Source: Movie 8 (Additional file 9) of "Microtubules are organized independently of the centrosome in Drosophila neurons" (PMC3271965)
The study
The authors ask whether the centrosome has a role in organizing microtubules in Drosophila neurons in vivo, using imaging of centriole markers and growing microtubules, centriole-gene mutants and laser ablation.

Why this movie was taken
It shows a class I ddaE sensory neuron in a living larva mutant for DSas-4, a gene needed for centriole duplication. EB1-GFP is expressed in neurons with one copy of the 109(2)80-Gal4 driver. EB1 binds growing microtubule plus ends, so moving spots (comets) mark growing microtubules and their direction of travel reports microtubule polarity. The paper has matching control movies and one of a mutant axon. Single panel, confocal, shown in inverted grey (signal dark on a light background). Printed labels mark the cell body and the dendrite; the other processes in view are not labelled. The printed clock runs from 0 to 283 s over 171 frames, about 1.7 s apart. Scale bar 10 µm.

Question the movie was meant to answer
In which direction, relative to the cell body, do EB1-GFP comets travel in the dendrite of a DSas-4 mutant neuron?

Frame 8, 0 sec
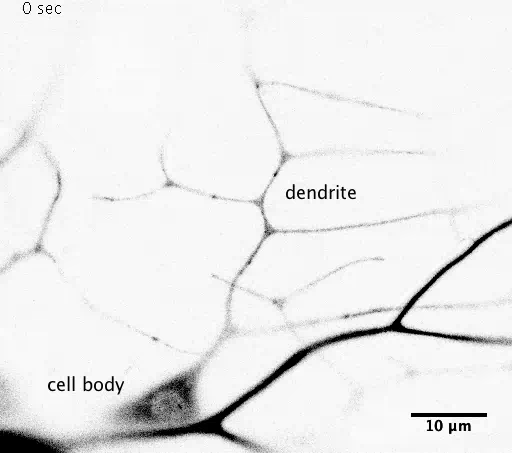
The neuron here is a class I ddaE cell, a sensory neuron spread beneath the larval body wall. Its cell body gives rise to a main dendrite with comb-like side branches. Microtubules support these processes and serve as tracks for motor-driven transport, so their polarity governs what is delivered where. In other work on wild-type Drosophila, axonal microtubules point plus ends away from the cell body, whereas those in mature sensory dendrites point plus ends almost uniformly toward it (PMC3570434). Centrosomes nucleate microtubules in many dividing cells, and the DSas-4 mutation blocks centriole duplication. The test is whether dendritic polarity survives that loss; the frame itself does not show whether centrioles are absent.

The mutant neuron has nonetheless built a branched arbor. EB1-GFP fills the cytoplasm of the cell body, is weaker over the nucleus, and runs diffusely through the branches as unbound protein. Compact spots on the main dendrite between branch points and on side branches are probably growing plus ends, suggesting microtubule assembly away from the cell body. The spot on a fine branch near the cell body could be a plus end or a fixed accumulation. The broader signal at branch points may simply reflect larger cytoplasmic volume. The heavily labelled process beside the cell body probably belongs to a neighbouring neuron. A single frame gives no direction; displacement of the spots must supply it.

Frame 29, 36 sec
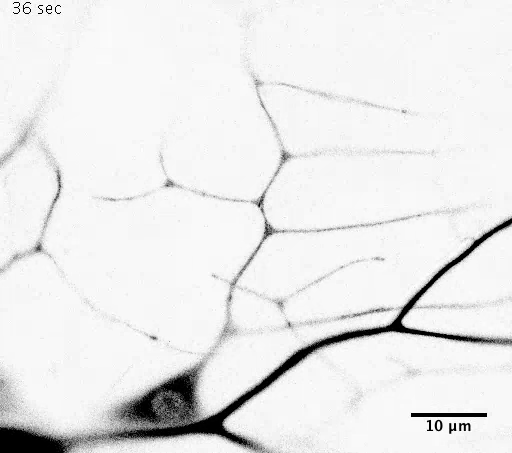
Microtubules in the mutant's main dendrite grow toward the cell body, the polarity known from wild-type dendrites. An EB1-GFP comet in the middle of the trunk moves about 4 µm proximally and reaches the branch point of the forked opposite side branch by about 31 s. That is roughly 0.13 µm/s, a plausible rate for plus-end growth. A second comet, on the stretch between the root of the long side branch (the lower branch point) and the cell body, moves about 3 µm proximally in the same time. Each comet marks tubulin addition at a plus end, and EB1 is lost from the older lattice behind. On the most distal visible side branch, an outlying comet also creeps about 2 µm toward the trunk.

The forked opposite branch holds an exception. Between the trunk and its fork, a comet moves steadily outward, from nearly 6 to about 7 µm from the trunk, at only 0.04 µm/s while the fork stays in place. Here at least one microtubule grows away from the cell body.

The spot on the fine branch beside the cell body stays put for 36 s, so it is probably a local swelling or EB1-GFP accumulation. The darker cell body tracks frame-to-frame focus changes, so it does not indicate more EB1.

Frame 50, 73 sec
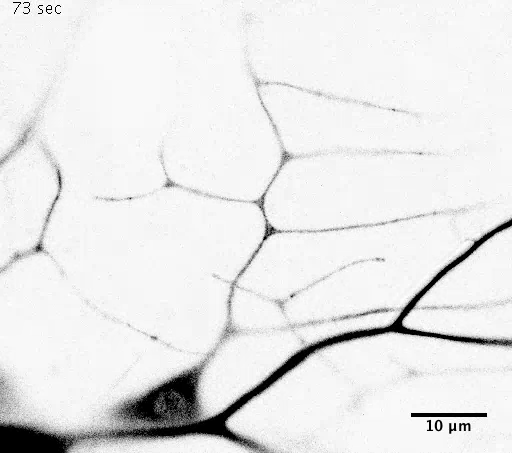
Microtubules in several side branches of the mutant dendrite are growing inward. On the long side branch that joins the main dendrite at the lower branch point, an EB1-GFP comet lies just over a micron from the junction at 48 s and reaches it by about 59 s, at roughly 0.1 µm/s. A spot then parts from the junction on its cell-body side, about 1 µm along the trunk by 73 s. The earlier trunk comet was still distal to the junction when this spot emerged, so the side-branch plus end probably turned toward the cell body.

Farther out, another comet on the long branch shifts more than 2 µm inward from 43 s, and comets on the next two side branches creep inward at 0.03 to 0.05 µm/s. On the trunk, the first comet leaves the opposite-branch junction and continues proximally. The exception persists: on the opposite branch, the outward comet gains another micron toward the fork.

A comet on the fine branch crossing near the main dendrite advances toward its fork between 67 and 73 s at about 0.12 µm/s. That branch may belong to a neighbouring cell, so I would not count it for ddaE. The spot beside the cell body still has not moved, supporting a static accumulation.

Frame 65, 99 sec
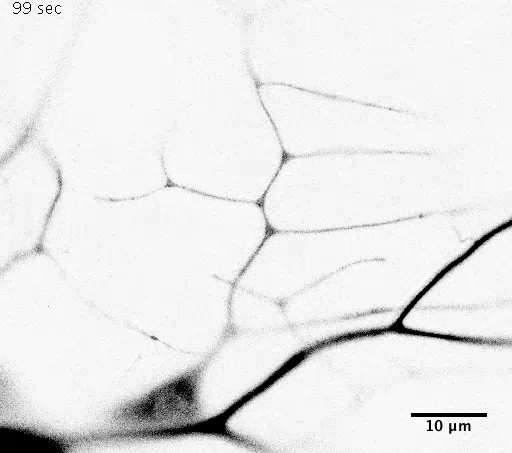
Microtubules in the mutant's side branches keep growing inward. On the long side branch that joins the lower branch point, the EB1-GFP comet far from the junction shifts steadily toward it, covering between 1 and 2 µm by 99 s. At about 0.06 µm/s it is somewhat slower than the trunk comets, perhaps because growth rate varies between plus ends. On the most distal visible side branch, a comet about 8 µm from the main dendrite moves roughly 1 µm inward by 92 s, at a similar rate.

On the main dendrite, the spot that left the lower branch point advances to about 2 µm on its cell-body side by 83 s, then holds still through 99 s, so this plus end probably paused. The comet on the fine, possibly neighbouring branch reaches its fork by about 81 s and merges there.

The outward comet on the opposite branch slows and fades by about 83 s, nearly 9 µm from the trunk. Most ddaE tracks so far point toward the cell body, so dendritic polarity looks largely normal, with a plus-end-out minority in one side branch.

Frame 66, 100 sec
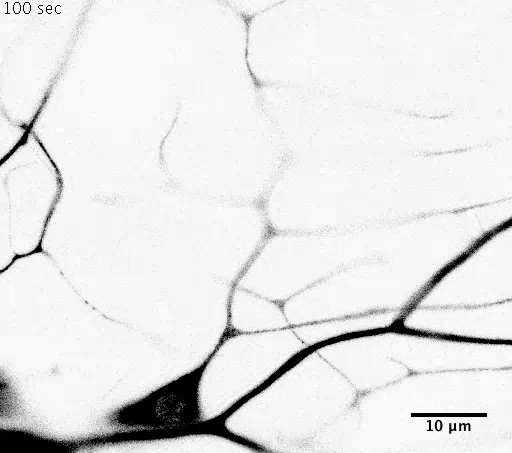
The dendrite itself probably did not change in this one- to two-second step. The focal plane jumped, so the cell body and proximal dendrite sharpen while the middle of the arbor, including the side branch carrying the last inward comet, blurs. That comet is hard to follow here for optical reasons, which says nothing about whether its microtubule stopped growing. Likewise, the static spot near the cell body has left focus and should not be read as disassembly.

The new plane clarifies anatomy. EB1-GFP fills the cytoplasm around a paler, round nucleus, and the main dendrite runs continuously from the cell body to its first branch point, which makes "toward the cell body" unambiguous for later comets. The fine crossing branch continues beyond its fork, past the heavily labelled process, to another set of branches, strengthening the case that it belongs to a neighbour.

Small spots on the fine branch left of the cell body could be comets, but one frame gives no direction. The polarity evidence is unchanged.

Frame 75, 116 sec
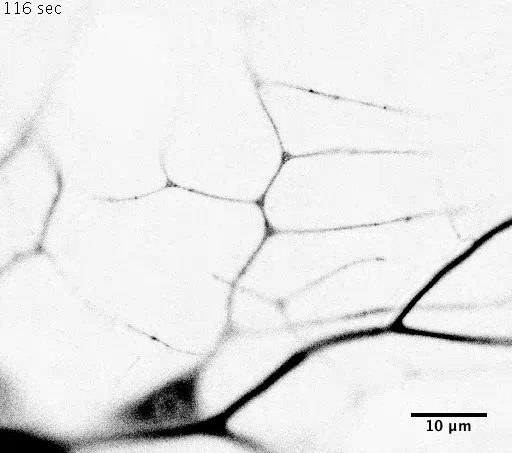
Microtubules in the trunk and outer side branches of the mutant dendrite are growing toward the cell body. On the main dendrite, a dense EB1-GFP comet leaves the opposite-branch junction at about 104 s and moves 2 µm proximally by 116 s, at 0.16 µm/s, closing on the lower branch point. As focus returns to the arbor, a bright comet on the uppermost visible side branch moves almost 1 µm inward between 109 and 116 s, roughly 0.1 µm/s. On the long side branch, the comet followed before the focus jump reappears on course and covers about 1.5 µm inward from 100 to 116 s. Its microtubule therefore kept growing while out of focus.

A second spot farther out on the uppermost branch moves less than 0.5 µm inward. On the opposite side branch a spot moves less than 0.5 µm outward, too little to count alone, although it starts where the earlier outward comet faded.

The spot beside the cell body reappears in place, again behaving as a static accumulation. The spots farther along that fine branch held still from 100 to 106 s, so my suggestion that they were comets is unlikely. Inward polarity gains support.

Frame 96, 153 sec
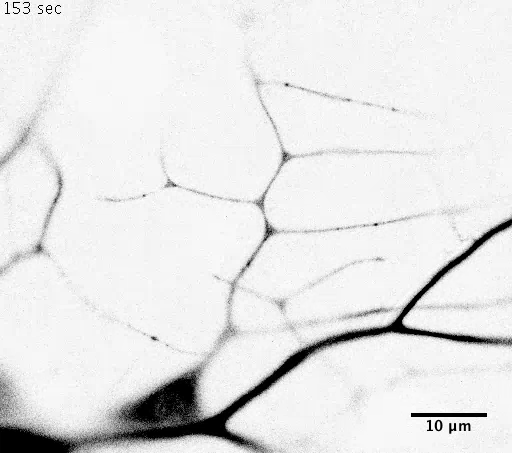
Microtubules in the mutant arbor keep adding tubulin at plus ends, most of which point toward the cell body, along tracks long enough to be convincing. On the main dendrite, the EB1-GFP comet approaching the lower branch point passes through it by about 125 s and runs on proximally, about 6 µm in 37 s at 0.16 µm/s. A second trunk comet nearer the cell body moves 2 to 3 µm proximally and passes the fine crossing branch. On the uppermost side branch, the bright comet advances about 3.4 µm inward, and on the long side branch the followed comet covers about 4 µm. Both run at roughly 0.1 µm/s without visible pauses, consistent with sustained polymerization.

Two comets go the other way. On the opposite side branch, a compact comet moves steadily outward by nearly 2 µm, at about 0.06 µm/s, and merges with the fork by 146 s. On the uppermost branch, a fainter one shifts about 1.5 µm outward, from 10.5 to 12 µm from the trunk, while the bright comet on the same branch moves inward. These are plus-end-out microtubules, slower than most trunk comets.

The accumulation beside the cell body remains static. Dendritic polarity is thus mostly, not wholly, plus ends toward the cell body in this DSas-4 mutant.

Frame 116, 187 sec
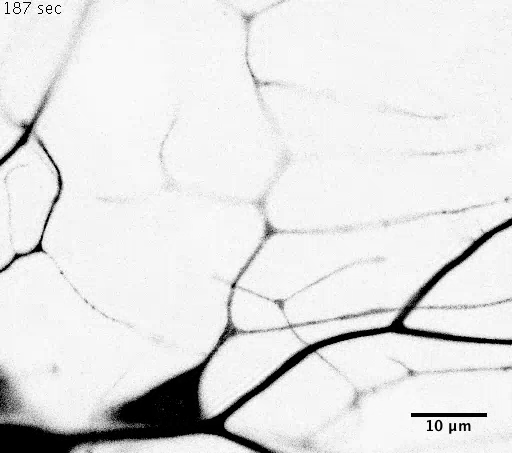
Microtubules in the mutant's trunk and side branches keep growing toward the cell body. On the main dendrite, the EB1-GFP comet that crossed the lower branch point runs about 3 µm farther proximally. It reaches the fine crossing branch between about 177 and 184 s, so the dark dot seen there is probably this plus end adding to the overlap of two processes. It appears to slow there, although the overlap makes its position uncertain. On the long side branch, the followed comet advances almost 4 µm inward by 187 s, at about 0.12 µm/s. With its earlier run, this looks like one plus end polymerizing for over two minutes. On the uppermost branch, the leading comet draws about 2.5 µm closer and lies about 1 µm from the junction, somewhat slower than before, while a spot farther out creeps inward.

The opposite side branch differs along its length. Beyond the fork, a comet moves more than 1 µm inward, toward the fork, whereas the stretch between fork and trunk earlier carried outward comets. I see no clear outward track in this interval.

The accumulation beside the cell body stays put. By 187 s the focal plane has shifted again, so blurred tracks do not tell us whether growth stopped.

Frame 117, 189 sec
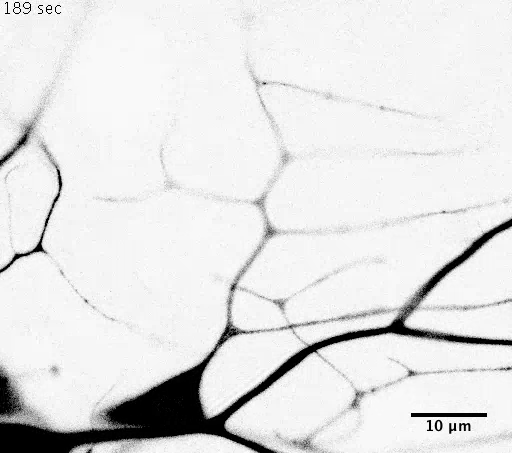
The mutant neuron does not visibly change its microtubule growth in this single step, nor should it: at about 0.1 µm/s a plus end adds less than 0.2 µm in 1.7 s, too little to read a direction. The differences come mainly from another focus shift, which sharpens the upper side branches and blurs the most distal trunk.

On the uppermost clearly visible side branch, two EB1-GFP spots stand out roughly 10 and 16 µm from the main dendrite. They are candidate plus ends, but they became visible with the focus change, so they are not evidence of new nucleation. On the long side branch joining the main dendrite midway along the trunk, a compact spot far from the junction keeps its place, as expected over so short an interval.

Spots along the fine branch left of the cell body vary in contrast without moving, again favouring static accumulations. The dot on the trunk at the crossing weakens with focus and lies slightly toward the cell body, consistent with a comet passing the overlap. The polarity evidence is otherwise unchanged.

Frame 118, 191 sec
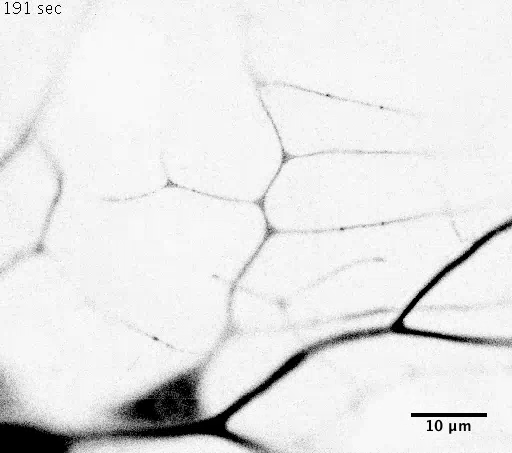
Microtubule growth in the mutant dendrite has no readable direction over this step, because at about 0.1 µm/s a plus end adds less than 0.2 µm. The focal plane shifted again, so the paler cell body and weaker proximal trunk do not mean EB1-GFP was lost.

The new plane does show which candidates persist. On the uppermost side branch, the two EB1-GFP spots about 9 and 16 µm from the main dendrite stay essentially in place and sharpen, so they are real local concentrations, either growing plus ends or static accumulations. On the long side branch joining the lower branch point, two spots about 9 and 15 µm out become distinct. The inner one lies where the followed inward comet, about 10 µm out at 187 s, should now be, so it is probably the same growing plus end. The farther spot fades with focus and has no direction yet.

The spot on the fine branch beside the cell body is back in its old position, which again argues against a comet. The evidence for mostly inward polarity is unchanged.

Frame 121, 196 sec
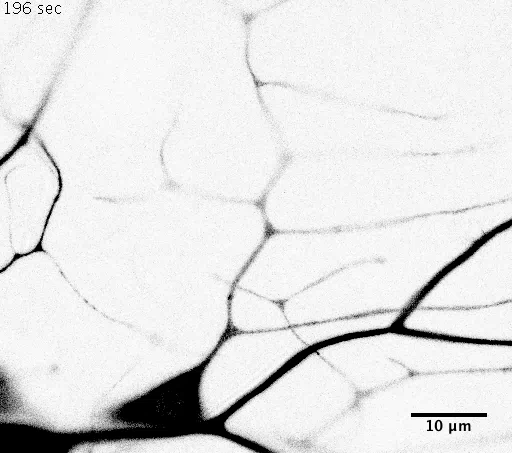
Microtubules in the most proximal trunk of the mutant dendrite also grow toward the cell body. As focus shifts onto this stretch, an EB1-GFP comet stands out on the main dendrite just on the cell-body side of the fine crossing branch, and between 193 and 196 s it slides about 0.5 µm toward the branch point nearest the cell body. That is roughly 0.15 µm/s, matching the trunk comet followed since 104 s. It emerges from the crossing just after that comet reached it, so it is probably the same plus end, which has now grown through two branch points.

The new plane also shows the fine branch beside the cell body continuing from the neighbouring arbor, so its static accumulation probably does not belong to ddaE. On the long side branch, the inward comet remains faintly visible just under 9 µm from the junction; the other side-branch candidates blur with focus, so their directions remain unresolved. The darker cell body and proximal trunk likewise reflect focus, not more EB1-GFP.

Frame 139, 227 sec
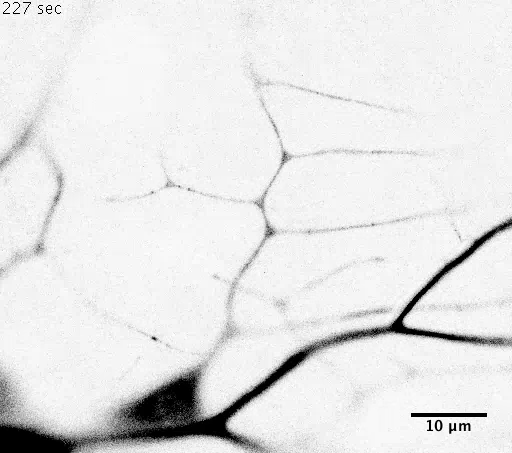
Microtubules in the mutant's trunk and side branches are growing steadily toward the cell body. On the proximal trunk, the EB1-GFP comet that passed the crossing runs on at about 0.13 µm/s and comes within 1 µm of the branch point nearest the cell body by 226 s. A second comet leaves the crossing at about 207 s and moves about 1.5 µm the same way, so the recurring dot there was partly a passing plus end. On the long side branch, the followed comet advances from about 8 to 5 µm from the junction between 201 and 227 s, at about 0.12 µm/s without a visible pause. The outer spot on this branch also creeps inward by about 1 µm, and on the uppermost branch a comet 2 µm from the trunk closes half that distance.

On the outer part of the opposite branch, a comet again moves about 1 µm inward, toward the fork. On the fine, probably neighbouring branch, another moves about 1 µm toward its fork between 212 and 222 s, so it too grows inward along that branch.

The accumulation beside the cell body stays put. I see no outward track in this interval; inward polarity gains support.

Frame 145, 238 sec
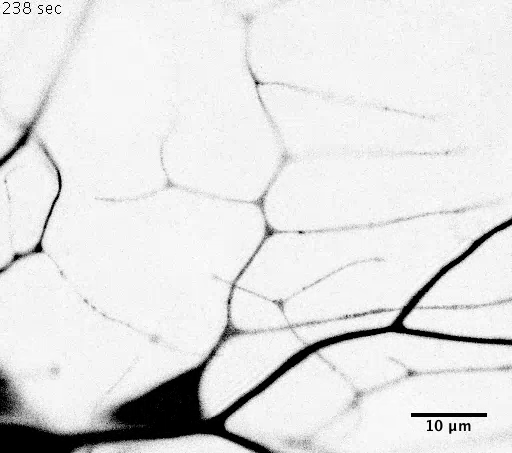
A microtubule in the mutant's long side branch, the one joining the lower branch point, keeps growing toward the main dendrite. Its EB1-GFP comet advances from about 5 to just under 4 µm from the junction, still near 0.12 µm/s. The track can be followed back almost to 43 s, so this plus end has probably polymerized inward for more than three minutes, through several focus shifts that blurred other branches.

Where the most distal visible side branch meets the trunk, the comet followed over its last 2 µm sharpens at 233 s and enters the junction by about 236 s, another inward plus end. On the proximal trunk, the comet that left the crossing moves a further micron toward the cell body. The outer spot on the long branch barely shifts.

The accumulation on the fine branch beside the cell body only blurs, and the smaller spots along that branch hold position from 234 s, so none behaves as a comet. I see no outward growth here, and the inward bias persists.

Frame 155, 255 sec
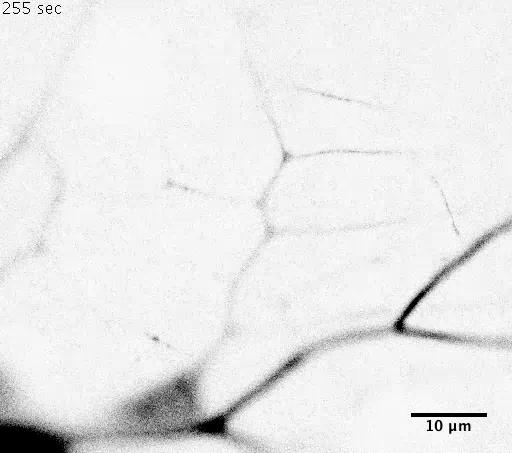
A microtubule in the long side branch of the mutant dendrite keeps adding tubulin at an end directed toward the main dendrite. Its EB1-GFP comet, just under 4 µm from the lower branch point at 238 s, is about 2.5 µm away at 247 to 250 s and near 1.6 µm by 255 s, still close to 0.12 µm/s. On the proximal trunk, another comet moves nearly 2 µm toward the first branch point, at about 0.1 µm/s, so inward growth continues there too.

On the next side branch out, an outlying comet moves more than 1 µm inward at about 0.07 µm/s. One on the uppermost branch creeps inward by over 0.5 µm. On the opposite branch, a spot between trunk and fork edges about 0.4 µm outward from 247 s. This is too little to count alone, but the same stretch carried outward comets earlier.

The accumulation on the fine branch beside the cell body still does not move. The paling of the cell body and trunk by 255 s reflects a focus jump, not loss of EB1-GFP.

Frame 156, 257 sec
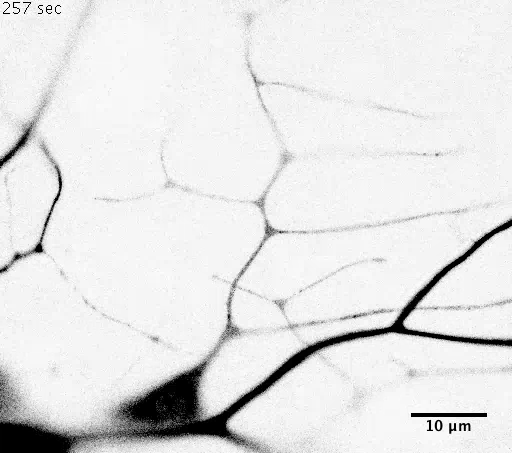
Microtubule growth cannot be read from this single step, since a plus end adds only about 0.2 µm in 1.7 s. The sharper branches and darker cell body come from the focal plane returning to the arbor, not from a rise in EB1-GFP or new assembly.

The recovered plane does help with three tracks. On the long side branch joining the lower branch point, a dense spot lies about 1.5 µm from the junction, where the followed comet should be, so the same plus end is probably still polymerizing inward just short of the trunk. On the next side branch out, the compact spot about 20 µm from the trunk continues the inward track seen since 238 s. On the trunk, the spot 1 to 2 µm distal to the branch point nearest the cell body is the proximally moving comet that left the crossing earlier.

The accumulation on the fine branch beside the cell body remains in place. The polarity evidence is otherwise unchanged.

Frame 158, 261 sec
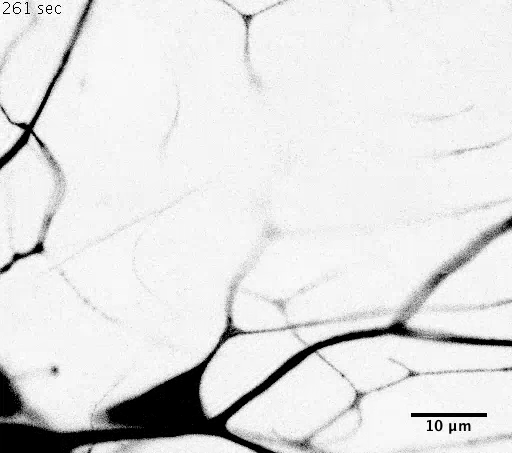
Microtubule growth in the mutant dendrite cannot be read over these 4 s, because a plus end would add only about 0.5 µm while the focal plane sweeps away from the middle of the arbor. The inward comet on the long side branch, last placed about 1.5 µm from the lower branch point, blurs by 259 s, so its arrival at the trunk goes unseen.

On the next side branch out, the compact EB1-GFP spot barely shifts by 259 s. At 261 s the sharpest signal lies 2 to 3 µm farther out, but that would require well over 1 µm/s, far too fast for polymerization here. A different stretch has come into focus, so this is not outward growth.

The new plane resolves the trunk's distal fork and follows the fine crossing branch into the arbor beyond the heavily labelled process, again suggesting a neighbouring cell. The darker cell body and the fading static accumulation also reflect focus. The inward-polarity evidence is unchanged.

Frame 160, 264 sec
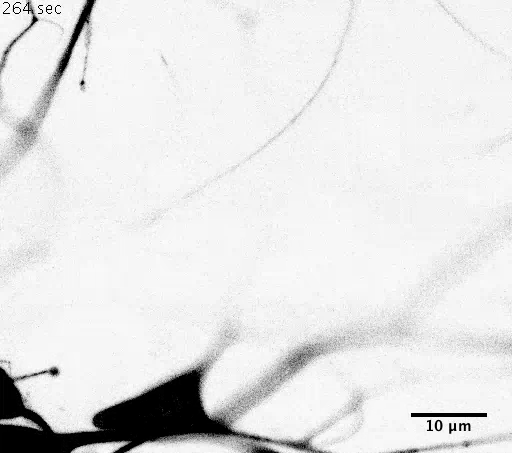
The neuron's microtubules cannot be assessed over these 3 s: a plus end would add only 0.3 to 0.4 µm, while the focal plane keeps leaving the arbor. The branches blur together by 264 s, which a real loss of EB1-GFP or collapse of the dendrite would not produce so fast. Structures still in focus hardly shift sideways, so the displacement is mainly in depth, perhaps from the larva's body wall moving or from refocusing.

The new depth shows how easily focus can mimic growth. A long, fine process seems to extend by tens of micrometres within 2 s, far beyond any polymerization or outgrowth rate, so it already existed. An isolated dot next to the heavily labelled structure proves to be the swollen end of a short side process and holds its position, so it is not a comet. A similar knobbed process sharpens on a neighbouring branch. The inward-polarity evidence is unchanged.

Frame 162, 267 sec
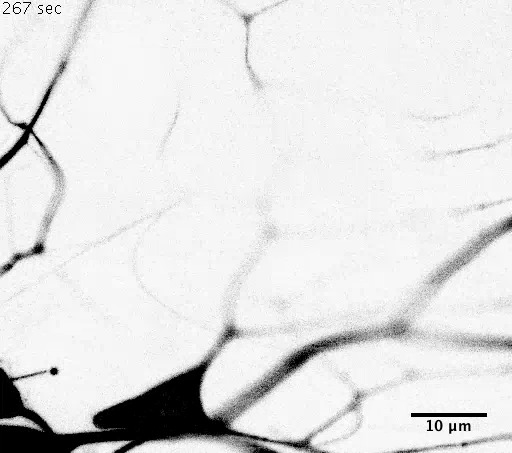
The mutant neuron's proximal arbor is intact, but its microtubules still cannot be read: over these 3 s a plus end would add only 0.3 to 0.4 µm. At 266 s the processes near the cell body blur further, then by 267 s the focal plane swings part of the way back and they sharpen, while the middle of the arbor stays blurred. Branch points, including the first one beyond the cell body, reappear at the same lateral positions, which supports my view that the earlier fading was neither collapse nor loss of EB1-GFP.

The upper part of the long fine process fades between 266 and 267 s while a lower stretch stays visible. That is far too fast for retraction, so different stretches have simply entered and left the focal plane. The knobbed side process blurs and returns with its swollen end in place, again unlike a comet. Local dense spots on the recovered branches may be varicosities or plus ends, but have no direction yet. The polarity evidence is unchanged.

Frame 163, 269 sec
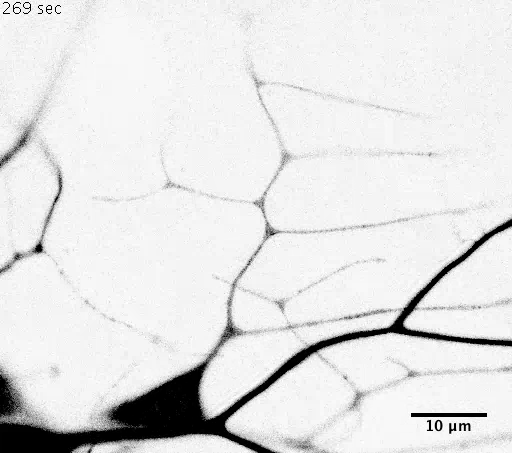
The mutant arbor comes back into focus with its trunk and side branches connected, so the fading since 259 s was neither collapse nor loss of EB1-GFP. A plus end would add only about 0.2 µm in this step, so the frame itself gives no new direction.

It does bear on earlier tracks. The inward comet on the long side branch was about 1.5 µm from the lower branch point at 257 s; at 0.12 µm/s it should have reached the trunk by now. No distinct spot remains on that last stretch and the junction is dense, which fits arrival. Catastrophe or EB1 loss during the focus gap would look the same, and junctions are dense anyway.

On the next side branch out, a compact spot lies about 19 µm from the trunk, roughly 1 µm closer than at 257 s. This fits the inward comet there continuing to grow at about 0.08 µm/s while out of focus. A weak spot about 12 µm out on the long branch is closer than the slow outer spot was at 236 s and is probably the same inward plus end. The evidence for mostly inward polarity is slightly strengthened.

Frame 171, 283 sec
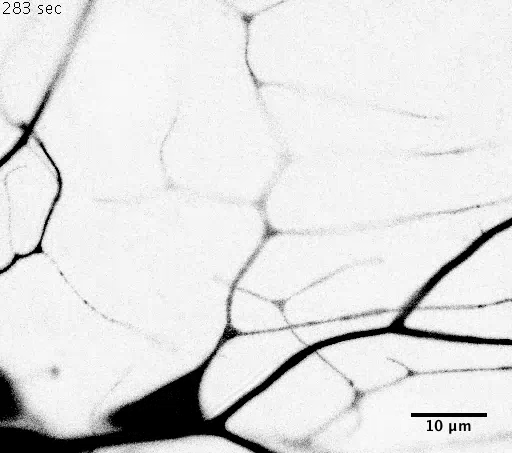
The mutant's microtubules grow only slowly in the side branches in this last stretch. On the long side branch, the weak EB1-GFP spot about 12 µm from the lower branch point comes about 0.5 µm closer by 281 s. Spots about 16 µm out on the uppermost side branch and 19 µm out on the next shift inward by less than 0.5 µm. Each is too small a shift to count alone, but all fit the slow inward growth already seen in these outer branches. The accumulation beside the cell body sharpens at 271 and 281 s in the same place, changing only with focus.

Over the whole movie, every clear trunk comet travelled toward the cell body, as did most side-branch comets. The exceptions were outward comets in the inner part of the opposite branch and one in the uppermost branch, so a plus-end-out minority exists. The usual main-dendrite polarity therefore probably does not depend on ongoing centriole function. This is one neuron, and centriole loss is not shown here; centrioles inherited from the mother or acting earlier remain possible.

